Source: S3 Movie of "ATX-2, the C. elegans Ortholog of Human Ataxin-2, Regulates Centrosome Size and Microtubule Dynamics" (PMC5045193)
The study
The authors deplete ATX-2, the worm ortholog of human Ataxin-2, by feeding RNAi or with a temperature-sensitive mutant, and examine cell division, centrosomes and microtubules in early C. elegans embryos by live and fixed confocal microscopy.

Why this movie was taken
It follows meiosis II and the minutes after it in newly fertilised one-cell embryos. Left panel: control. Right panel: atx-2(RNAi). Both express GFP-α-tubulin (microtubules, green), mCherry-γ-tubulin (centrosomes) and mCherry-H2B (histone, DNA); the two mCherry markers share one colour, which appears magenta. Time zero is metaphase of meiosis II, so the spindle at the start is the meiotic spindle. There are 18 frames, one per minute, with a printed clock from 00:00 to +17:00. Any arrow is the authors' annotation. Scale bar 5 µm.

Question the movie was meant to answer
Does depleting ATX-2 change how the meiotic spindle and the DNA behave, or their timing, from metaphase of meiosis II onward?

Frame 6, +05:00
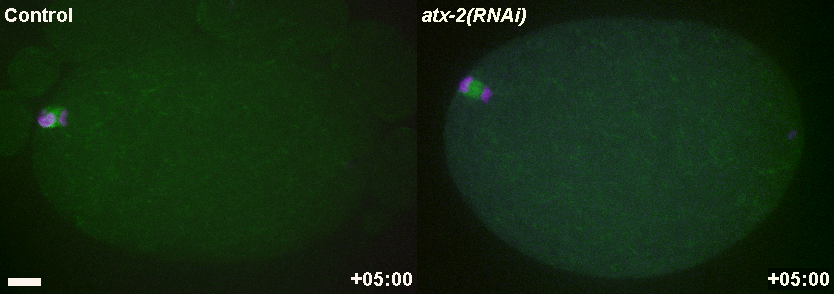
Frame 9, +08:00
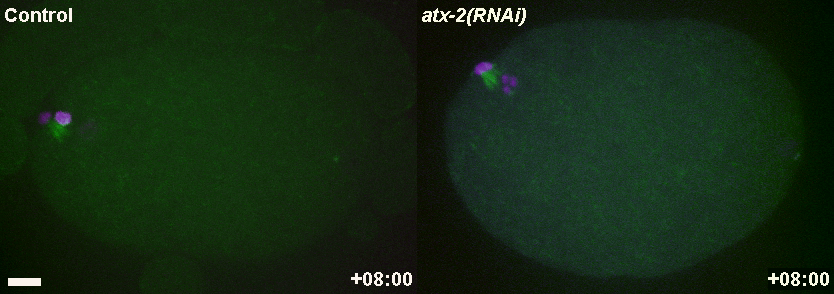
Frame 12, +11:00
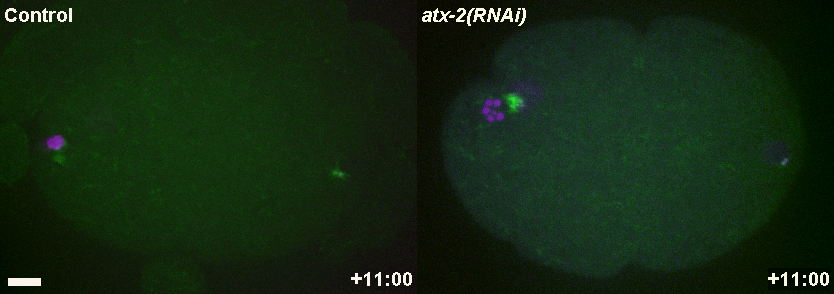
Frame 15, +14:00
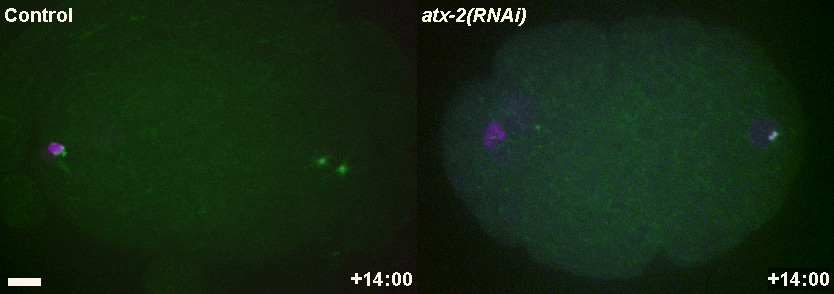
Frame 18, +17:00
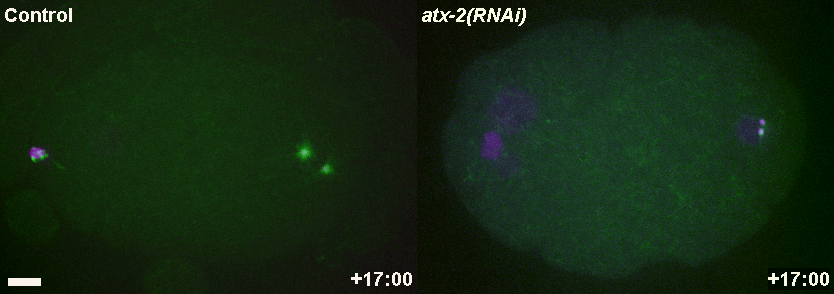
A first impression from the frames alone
Each chromatid set appears to decondense about two minutes after losing contact with midzone tubulin. In the depleted embryo the midzone loses contact with the inner set around +07:00 to +08:00, and that set softens at +09:00 to +10:00. The midzone stays with the outer set until about +11:00 and is gone by +12:00; the six bodies blur and merge at +13:00 to +14:00. The control fits loosely: its inner set fades as it leaves the midzone, and its cortical set stays compact longer. In other cells, midzone Aurora B activity can delay nuclear reassembly on nearby chromatin. Inference: here too the midzone may keep chromatin condensed locally. This could explain both the normal inner-outer lag and the late inner decondensation after depletion. A caution is that midzone tubulin lies beside the already decondensed pronucleus at +11:00 without visible recondensation.

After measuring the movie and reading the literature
Inner chromosome set loosens first; cause untested
In both worm eggs of this movie the chromosome set that moves away from the leftover meiotic spindle first also loosens first, but the delay varies from about zero to four minutes, and position at the egg's edge fits the order as well as the spindle does.

What is missing comes first: the midzone was not perturbed, Aurora B and the nuclear envelope are not marked, and only two embryos show this stage. Cause is untested.

After the second meiotic division a worm egg keeps one chromosome set and expels the other. In the atx-2(RNAi) embryo of S3 the expulsion fails, so both sets stay beside the leftover spindle midzone. The first reader proposed that each set decondenses about two minutes after leaving midzone tubulin.

The order is real. In 2 of 2 embryos the inner set loosens first. In the RNAi embryo it parts from tubulin at +05 to +06 and its bodies blur at +09 to +10. The outer set is clear of tubulin at +11, its bodies are still sharp at +12, and they blur from +13. That supports the reader for this set, and corrects my first reading: the earlier increase in area was mostly the set turning end-on.

The two-minute interval is not general. Approximate lags are 3-4 min (RNAi inner), 2-3 (RNAi outer), 0-1 (control inner) and 3-4 (control outer), so 1 of 4 sets sits near two minutes. With one frame per minute, small differences mean little, but the control inner set loosens as it parts. The RNAi outer set is also slow: it keeps about half its peak six minutes after contact ends. The control's striking compact body is the first polar body and says nothing about the anaphase II sets.

Two local causes predict the order. Near the midzone: in the control the inner set is 2.0-5.6 um from tubulin at +08 to +10 while the outer stays within about 1 um and loosens last. At the cortex: the RNAi outer set lies within 0.6 um of the edge until +08, then sinks to 5.6 um by +12. Against the cortical reading, the control outer set spreads without returning to bulk cytoplasm. Against the midzone reading, lags are unequal, and in S1 the second polar body stays compact without an attached midzone. Neither is excluded.

The source reports failed extrusion in 22% of embryos and extra DNA, not this timing; Figs 1, 3 and S5 were viewed. A retained second polar body lagging in migration is known from gna-2 embryos, envelope closure around meiotic microtubules is known, and an Aurora B ruler is known in fly and human mitosis. What is left is a timed pair of sets in one failed extrusion and one control. An envelope marker in several failed extrusions, with early midzone removal, would separate the causes.

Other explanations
1. Midzone Aurora B-like brake: about 20%, untested here. For: the set farther from tubulin loosens first in 2 of 2 embryos; in the control the inner set is 2.0, 3.8, 5.6 um away at +08 to +10 while the outer stays within 0.6-1.0 um and loosens last; RNAi outer bodies stay sharp until 2 min after contact loss. Against: unequal lags (0-1 to 3-4 min); slow RNAi outer rate after tubulin is gone; control inner loosens as it parts, and control outer loosens while within about 1 um; tubulin against the inner pronucleus at +11 (gap 0) leaves it diffuse at +12, which is weak because a closed nucleus need not recondense. In S1 the control's second polar body stays compact through frame 25 with at most a small tubulin remnant beside it, so contact loss is not sufficient there.
2. Spindle microtubules locally block envelope closure, no kinase gradient: about 15%. For: known order of envelope closure in C. elegans meiosis II. Against: same uneven lags.
3. Limited nuclear-assembly material, or a different fate of outer chromatin: about 15%. For: slow RNAi outer rate beside a growing pronucleus. Against: no test.
4. Imaging (rotation, focus) sets the apparent times: about 15%. For: RNAi outer summed red rises 8597 to 22969 over +07 to +10; control outer sum collapses at +11. Against: single-body width and valley measures still show late blurring, with half-maximum area rising 224 to 385 px over +13 to +17.

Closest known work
All opened by passages, none read whole.
Nearest: PMC1635065: gna-2 embryos form but do not extrude the second polar body; the maternal pronucleus decondenses on time and the unextruded body lags in migration. Same: retained outer set trailing its sister. Differs: other gene, lag is in migration, no tubulin measure.
PMC10668030: in C. elegans meiosis II the envelope starts away from the spindle, closes around persisting microtubules, and the pronucleus expands as the spindle dissipates. Same: inner-set order. Differs: outer set not compared.
PMC6706241: midzone Aurora B-Cdk1 ruler delays decondensation in fly and human mitosis, tested by perturbation. Differs: cells.
PMC10040841: review of the gradient; passages gave no C. elegans oocyte test.
PMC7571700: furrows can regress and release chromosomes back into the oocyte (mei-1, meiosis I).
PMC11222656: Ran-GEF loss makes first polar body extrusion fail.
PMC11288632: ATX-2 in meiotic embryos, about sperm contents.
Left as new: timing of both sets against tubulin in one failed extrusion, plus one control.

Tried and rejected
Withdrawn after the recheck: my claim that the RNAi outer set loosens while touching the midzone. Single-body widths show blurring only from +13. Also withdrawn: 'steady area' during late blurring; half-maximum area rises.
Tubulin thresholds 12-55 give no equal lag of two minutes. Control outer values in a check after +10 mixed in the first polar body and were dropped. Summed red was rejected for the RNAi outer set because rotation dominates. Control edge depth is unusable (4.8, 0.6, 3.9, 6.5, -0.6 um on successive frames), as is the first-polar-body peak there (includes printed labels). The peak finder returned 3-5 bodies where about six are visible. A faint third red patch below the RNAi outer set from about +13 was not identified.

